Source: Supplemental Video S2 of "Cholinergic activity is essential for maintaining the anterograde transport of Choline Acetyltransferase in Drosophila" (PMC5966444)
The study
The authors film the movement of choline acetyltransferase (ChAT), a soluble enzyme that makes acetylcholine, in axons of lateral chordotonal (lch5) sensory neurons of dissected third-instar Drosophila larvae with the nervous system intact. They test the role of the motor Kinesin-2 and of cholinergic activity in this transport.

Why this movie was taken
It is the wild-type, untreated FRAP (photobleaching and recovery) set. GFP-ChAT is expressed in cholinergic neurons (chaGal4>UAS-GFP-ChAT/+). Four stacked panels, labelled 76h, 77h, 78h and 79h, show axon segments from larvae of those ages (hours after egg laying). Pseudocolour shows GFP-ChAT intensity, from blue/black (0) to white (100). White boxes probably mark the bleached region, about 10 µm of axon next to the cell body; the cell body side is probably left, but neither is labelled. Protocol: about 0.5 s before bleaching, 1.0 s of bleaching, then recovery. Confocal, 10 frames per second; printed clock 0.0 to 9.4 s. Scale bar 10 µm.

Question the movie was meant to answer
Does GFP-ChAT fluorescence return to the bleached axon segment, how much and from which side, and does this differ between ages?

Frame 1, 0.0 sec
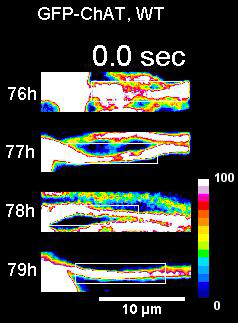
Each panel shows lch5 sensory neurons, stretch-sensing cells whose axons carry signals to the central nervous system and release acetylcholine at their terminals. ChAT makes that transmitter but is synthesised mainly in the cell body, so the axon must be supplied with enzyme over a long distance. From other work, soluble proteins travel mostly as slow axonal transport, 1 to 10 mm a day for the cytosolic class (PMC4893161), with diffusion mixed with motor-driven movement; here Kinesin-2 is the candidate motor.

Before bleaching, GFP-ChAT fills the axons in all four larvae. At 76h, 77h and 79h they lead from a very bright swelling, probably the cell body, which would be the reservoir. At 78h only a bright trunk is in view at that end, splitting into two axons around a dim gap, and the upper branch runs through the box. Neighbouring axons of the organ run together at 76h to 78h, while a single axon emerges at 79h. The enzyme looks spread along the axon rather than confined to a few puncta, as expected for a soluble protein, though the 79h axon thins to patchier signal farther out. About half of the axon area inside the boxes is at the top of the scale, so differences in enzyme level there, or between ages, cannot be read.

Bleaching the boxed segment will destroy its fluorescence without removing the enzyme, so any returning signal must come from unbleached GFP-ChAT moving in, by diffusion, transport or both.

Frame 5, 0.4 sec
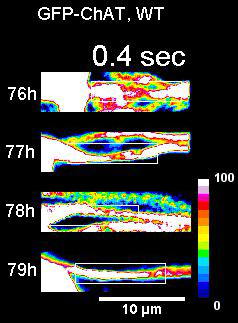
The axons are still in their pre-bleach steady state: GFP-ChAT fills all four boxed segments, and no bleached gap has appeared. A steady pattern does not mean the enzyme is still. A freely diffusing protein of this size could probably move a micrometre or more in 0.4 s, but molecules replacing one another at equal rates leave the fluorescence unchanged, which is why bleaching is needed to expose the exchange.

The thinner or dimmer stretches lose a little signal, most clearly in the outer part of the 79h axon and midway along the 76h axons. No bright packet moves along the axon to account for this, so it is not evidence of transport. Slight bleaching by the imaging light, or a small focus shift, is more likely; the saturated cell-body end would hide a similar loss. This small decline matters later, because it would make recovery look less complete than it is.

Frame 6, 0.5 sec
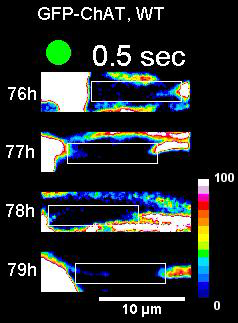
The laser has now destroyed GFP-ChAT fluorescence in the boxed segments of all four larvae, confirming that the boxes mark the bleached region. The axons and their enzyme are presumably still there; only the label is gone. Unbleached GFP-ChAT persists on both sides, in the cell body and in the axon farther out, so either could refill the gap.

The gap edges are already graded: weak signal reaches in from the cell-body end at 77h and faintly at 78h, as a thin thread at 79h, and from the outer end at 76h and 78h. Mobile enzyme entering during the bleach could produce this, but so could incomplete bleaching, so it does not yet show a direction of transport.

Neighbouring axons outside the boxes also dim. At 77h the neighbour drops to roughly half its level and loses almost all its saturated signal. The separate upper axon at 78h also halves, and the upper neighbour at 76h loses about a third. Stray laser light probably explains much of this, because these axons lie partly or wholly outside the boxes; bleached enzyme spreading out could add to it where axons are continuous. Either would locally deplete the fluorescent supply for recovery.

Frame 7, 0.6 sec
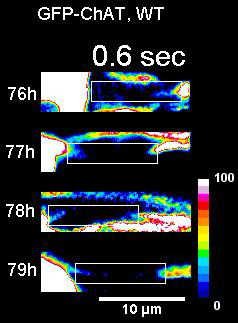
Recovery has barely begun: GFP-ChAT is still almost absent from the middle of all four bleached segments, while unbleached enzyme may be starting to enter from the cell-body side. There, the weak signal at the box edge strengthens slightly at 77h and fills a short wedge at 78h. At 79h the edge also brightens a little, but the faint thread beyond it breaks up, so that thread was probably near noise rather than a moving front. At 76h only scattered, dim signal is added.

These changes are close to frame-to-frame flicker. If real, a smooth, short-range gain within 0.1 s suits diffusion, since a motor moving about 1 µm/s would advance only about 0.1 µm. No discrete packet enters.

The outer 79h axon dims slightly, which could be exchange with bleached enzyme or just fluctuation. The printed clock seems not to count the full 1 s bleach, so some exchange probably preceded these frames.

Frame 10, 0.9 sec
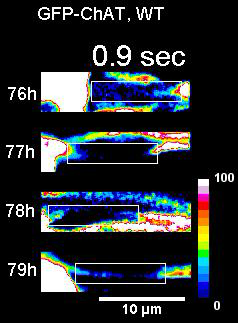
Unbleached GFP-ChAT is now refilling the bleached axons, and from both ends. At 78h the wedge on the cell-body side strengthens while a faint zone spreads in from the outer axon. At 79h a thin thread persists from the cell body into the middle and dim signal extends inward from the outer end. That thread is therefore probably real enzyme near the detection limit, not just noise as I suggested before.

Entry from both ends, smooth and without a travelling packet, fits diffusion of soluble enzyme. A motor at about 1 µm/s would add only 0.3 µm in this interval, though a small directed component could be hidden.

At 76h the outer end brightens, but weak signal also rises across the whole segment with no clear front. Fast diffusion, enzyme from other focal depths, or GFP molecules recovering from a reversible dark state could each contribute. The 77h middle stays almost empty, so recovery is uneven, but one axon per age cannot establish an age effect.

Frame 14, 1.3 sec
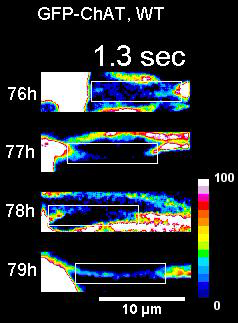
Unbleached GFP-ChAT continues to refill the segments, most clearly at 79h, where the broken thread strengthens into a nearly continuous strand linking the cell body to the outer axon. Its gain over successive frames supports real enzyme inside a thin axon. The strand is brighter in the half nearer the cell body, while the outer end also brightens and reaches inward, so both sides probably contribute.

At 78h the cell-body wedge intensifies and the outer zone extends a little, leaving a dim middle. At 76h weak signal rises modestly, mostly at the outer end and patchily near the cell body. At 77h enzyme creeps in slightly at both edges, but faint spots in the middle come and go, so they are not moving packets.

A motor at about 1 µm/s would cover only 0.4 µm in this interval, so diffusion probably dominates, with entry at both ends and middles lagging. Incompletely bleached enzyme or reversible GFP recovery could add to the 79h strand, and a slow directed bias remains possible.

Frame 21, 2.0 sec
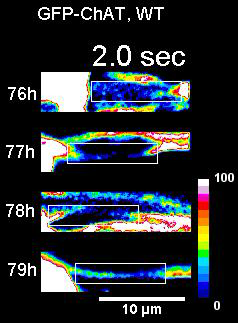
Unbleached GFP-ChAT keeps refilling the axons from both ends, but the stronger side differs between larvae. At 78h the half nearer the cell body gains about 11 units of the 0 to 100 scale against 3 in the outer half, and the wedge beside the cell body starts to reach the top of the scale. At 79h both halves gain, the one nearer the cell body slightly more. At 77h both mouths of the axon brighten strongly, and in this interval the outer mouth gains more. At 76h enzyme builds up mainly inside the outer edge, while the rest gains weak, mottled signal.

At 77h, faint enzyme now lines up from both ends along the path the axon had before bleaching, with a gap between. Some of the spots I dismissed as flicker therefore probably mark the axon becoming detectable again.

About 1.5 s after bleaching, faint signal reaches 3 to 4 µm from the cell body at 77h. Diffusion of a soluble protein could cover that. Heterotrimeric Kinesin-2, which moves at about 0.3 to 0.5 µm/s in worms (PMC7018031), would manage less than 1 µm, although exchange during the bleach adds uncertainty. The cell-body lead at 78h could reflect a larger reservoir or an outward transport bias; these frames cannot separate them.

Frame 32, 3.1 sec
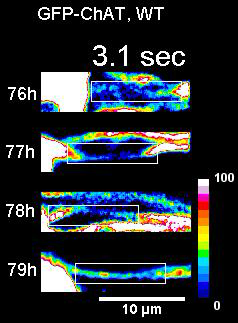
Unbleached GFP-ChAT from the two ends is now meeting in the middle of the bleached axons. At 77h the axon's path has become almost continuous, and its two halves gain equally, with enzyme building up strongly at both mouths. At 79h the gap toward the outer end fills, and the strand is continuous and brighter along its length. At 78h part of the cell-body wedge is at the top of the scale and weak signal bridges the middle, again with much more enzyme on the cell-body side.

The 77h middle, about 5 µm from either edge, holds only a few per cent of the full scale roughly 2.6 s after bleaching. An effective diffusion of about 1 µm²/s would bring that much, whereas a 0.5 µm/s motor alone would fall well short. Entry during the bleach and residual fluorescence blur this estimate.

A bright spot has appeared about 3 to 3.5 µm into the 79h segment, but I cannot follow it as a moving packet; it may be a local swelling or fluctuation. At 76h weak signal rises evenly across the segment. The level beside the saturated cell body stays low, so those axons probably join their cell bodies outside this focal plane, or exchange poorly with them.

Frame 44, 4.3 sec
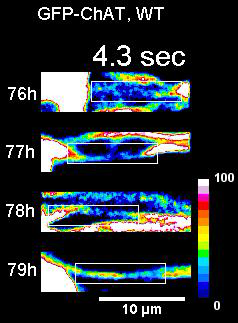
GFP-ChAT keeps refilling the axons gradually. At 78h and 79h most of the gain is in the half nearer the cell body, more than twice that of the outer half, whereas at 76h and 77h the two halves gain equally.

At 79h, the bright spot broadens into a stretch about 2.5 to 5.5 µm inside the segment. Its peak stays at about 3.5 µm, so it was not just a fluctuation, but it does not advance outward as a packet would. The stretch is brighter than the axon at the cell-body edge, which simple diffusion along a uniform axon would not produce. A thicker or better-focused axon region could explain it, and before bleaching the saturated core of the axon was widest about 3 to 3.5 µm in. Brief enzyme clustering or directed delivery is possible but not shown. The outer half remains weaker and flickers.

At 77h, enzyme strengthens along the axon from both ends, leaving the centre faintest. A very dim link toward the neighbouring axon also appears there, perhaps a fine process or out-of-focus signal. At 78h, more of the cell-body wedge saturates and it reaches farther in, while signal from the outer side rises modestly. The 76h axons gain only slightly, so recovery remains incomplete and uneven.

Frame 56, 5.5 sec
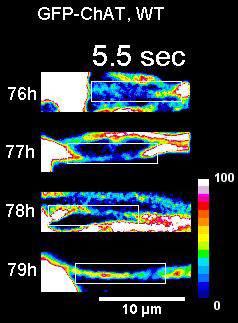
Recovery is slowing in all four larvae, as expected when diffusion evens out the difference between bleached and unbleached axon, but GFP-ChAT is still entering. The 78h axon gains most: the half nearer the cell body rises about 8 units of 100 in 1.2 s, as enzyme spreads outward beyond the wedge to 3 to 4 µm from the edge, while its outer half gains about 3. At 77h the axon strengthens slightly along its path, somewhat more toward the outer end. The cell-body mouth stays bright but fluctuates. At 76h weak signal rises a little in the half nearer the cell body, still without a front.

At 79h both halves gain slightly. The brightest point flickers but stays about 3.5 µm into the segment. Kinesin-2 at 0.3 to 0.5 µm/s should have carried a packet about half a micrometre outward, and a 1 µm/s motor over 1 µm, so a fixed, thicker or better-focused region is more likely, although local enzyme retention remains possible. A dim stretch near the outer end persists.

The outer 78h axon just beyond the box lost about a third of its saturated area between the bleach and 3.1 s, and it has held steady since. Exchange with bleached enzyme probably caused this early loss, so the fluorescent supply is reduced and incomplete recovery does not prove an immobile pool.

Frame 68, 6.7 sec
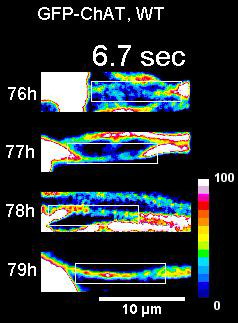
GFP-ChAT continues its slow refill. At 77h the half nearer the cell body gains clearly, about 7 units of 100, against 2 in the outer half, while the very dim link to its neighbour persists, so it is probably a real process or out-of-focus axon. At 78h signal spreads a little farther from the cell-body wedge along the upper edge of the axon, and the middle and outer part also rise. At 76h the outer half gains about 3 units, and changes near the cell body are little above flicker.

At 79h both halves gain. The brightest point reaches saturation but stays about 3.5 µm into the segment. Enzyme accumulates there without moving outward, as expected if a wider or better-focused stretch fills, though local retention remains possible. The dim outer stretch fills too.

Six seconds after bleaching, diffusion at about 0.6 to 1 µm²/s from both ends should have returned only about a tenth to a quarter of the enzyme to the middle of a 10 µm segment. The still faint 77h middle fits this and does not require an immobile pool. It is slow for a freely diffusing protein, however: GFP in bacterial cytoplasm gives 3 to 14 µm²/s (PMC3182251), and although the larger GFP-ChAT should move more slowly, transient binding, crowding or axon constrictions may also hold it back.

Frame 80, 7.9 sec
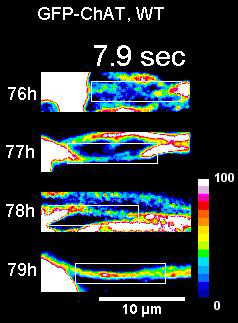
GFP-ChAT recovery is slow but has not stopped. At 79h the outer half gains most, about 7 units of 100, as the dim stretch near the outer end fills unevenly until the axon is almost continuous at mid-scale; the remaining gap in the enzyme is probably closing by exchange with both sides. The brightest point comes and goes at saturation, mostly 3 to 3.5 µm in, with no outward movement, which again favours a fixed wider or better-focused region, or local retention, over a travelling packet.

At 78h the half nearer the cell body rises by about 4 units, and the rest of the segment holds or rises slightly. Its outer axon is steady, at the reduced level it reached soon after bleaching. At 77h the outer half gains about 4 units while the half nearer the cell body pauses. The 76h axons gain only about 1 unit in each half, too little to see against flicker in single frames.

The 77h middle remains faint between bright mouths, as slow diffusion from both ends would leave it. Restricted or bound enzyme could add to this, but with signal still rising there is no plateau from which to read an immobile pool.

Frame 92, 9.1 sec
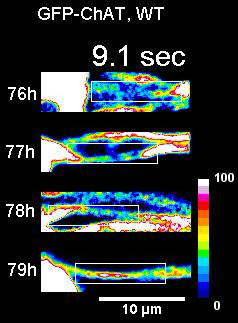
GFP-ChAT exchange continues, slowly enough that the overall pattern barely changes: about 8.6 s after bleaching, all four axons hold partial, uneven recovery that is still rising. At 77h the half nearer the cell body gains about 5 units of 100, and the faint middle a little. The link to its neighbour persists, supporting a real process or out-of-focus axon. At 78h both halves gain 3 to 4 units, with about twice as much signal in the half nearer the cell body. At 76h both halves gain about 2 units, visible only when frames are averaged over the flicker.

At 79h both halves gain about 3 units, so the outer gap keeps closing although single frames flicker. The brightest stretch lengthens outward in this frame, with a second peak about 5 µm in. The first peak stays near 3.5 µm and intermediate spots come and go, so this looks more like a fixed stretch filling than a packet leaving it.

Diffusion from both ends remains the simplest explanation, with a lasting cell-body-side lead at 78h that could be a larger reservoir or an outward bias. Kinesin-2-driven bias is neither shown nor excluded, and single axons cannot establish an age effect.

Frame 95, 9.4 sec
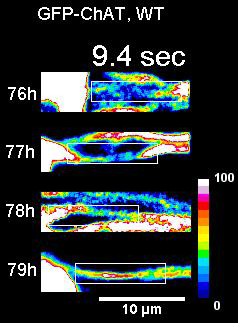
GFP-ChAT exchange presumably continues, but 0.3 s is too short to see it: any change is within flicker. The second peak at 79h is weaker while the one about 3 to 3.5 µm in remains, so the second was probably flicker, whereas the fixed bright stretch suggests a wider or better-focused region, or local retention. Averaged over the past 1.3 s, signal has still risen by 2 to 4 units of 100 in every larva, so the filming ends before recovery is complete.

About 9 s after bleaching, mobile GFP-ChAT has partly refilled all four segments, entering visibly from both ends at 77h to 79h. The balance differs: at 78h the half nearer the cell body holds about twice the signal of the outer half (69 against 34), at 79h somewhat more (58 against 47), at 77h the halves are similar, and at 76h the outer half leads (37 against 21). Diffusion can explain most of this; a Kinesin-2-driven bias is neither shown nor excluded. Slow axonal transport, with a net speed of 0.01 to 0.1 µm/s for another cytosolic cargo (PMC4893161), would shift enzyme by less than 1 µm in this time. Saturation before bleaching prevents reading a true recovered fraction, and the differences between these individual larvae cannot establish an age effect.

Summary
GFP-ChAT marks the soluble enzyme that makes acetylcholine, which lch5 axons receive from the cell body. Before bleaching (0.0 to 0.4 s), enzyme filled the axons continuously, without obvious packets. Bleaching removed most fluorescence from the boxed segments by 0.5 s, leaving unbleached enzyme at both ends, although neighbouring axons outside the boxes dimmed too.

By 0.9 s mobile enzyme was detectably entering, and at 77h to 79h it came from both sides. By 3.1 s weak signal bridged the segments. Refilling slowed from about 4 s but was still rising in all four larvae at 9.4 s, when it remained incomplete and uneven.

The smooth, two-sided entry fits diffusion of a soluble protein. An effective diffusion of about 0.6 to 1 µm²/s describes the 77h and 76h axons, and about 2 µm²/s, less well, the 78h one. That is slower than free GFP in bacterial cytoplasm, 3 to 14 µm²/s (PMC3182251), so size, transient binding, crowding or narrow stretches probably slow the enzyme. No travelling packet was found, although a packet of a fifth of full scale moving at 1 µm/s would have been. A Kinesin-2-driven bias is neither shown nor excluded: slow transport with a net speed of 0.01 to 0.1 µm/s, as for another cytosolic cargo (PMC4893161), would shift enzyme by less than 1 µm here.

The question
The movie answers this partly. GFP-ChAT fluorescence clearly returns in every segment, as frames at 0.6, 3.1 and 6.7 s show. By 9.4 s about 28% of the lost signal on this scale has returned at 76h, 47% at 77h, and 56 to 57% at 78h and 79h. These are not true recovered fractions, because about half of the axon area was saturated before bleaching and stray bleaching lowered the supply.

The balance of the two sides differs. At 78h the half nearer the cell body leads throughout and ends at about 69 against 34 in the outer half; at 79h it ends at 58 against 47. At 77h the halves are similar, and at 76h the outer half leads (37 against 21). So the cell-body-side lead appears in the two older larvae, as an outward flow that starts with age would predict. Yet one larva per age, with different axon geometry, focus and supply, cannot establish an age effect.

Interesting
The 78h lead could be an outward bias or a larger reservoir. In the matching hemicholinium-treated movie, the 78h halves end equal (40 against 39), but the 79h axon still leads near the cell body (43 against 31), so single axons vary whatever the treatment. I am confident of the asymmetry and not of its cause. Free GFP, Kinesin-2 mutants and bleaching farther along the axon, with unsaturated imaging and diffusion modelling, would help.

At 79h, enzyme signal peaks about 3 to 3.5 µm inside the segment, exceeds that at the cell-body edge and stays in place from 3.1 s. The saturated core of this axon was widest there before bleaching, so a wider or better-focused stretch is likely, though local retention is possible. Co-imaging a membrane marker and free GFP in z-stacks would separate these.

At 77h, the neighbouring axon outside the box falls to about half at bleaching and regains about three quarters of its loss by 6.7 s, while the bleached axon's middle stays faint. The dimmed upper neighbours at 76h and 78h regain little. Shallower or shorter bleaching with unbleached enzyme nearby probably explains the 77h recovery, though axons could differ in exchange. I am fairly sure of the contrast; bleaching each axon separately with equal depth would test it.

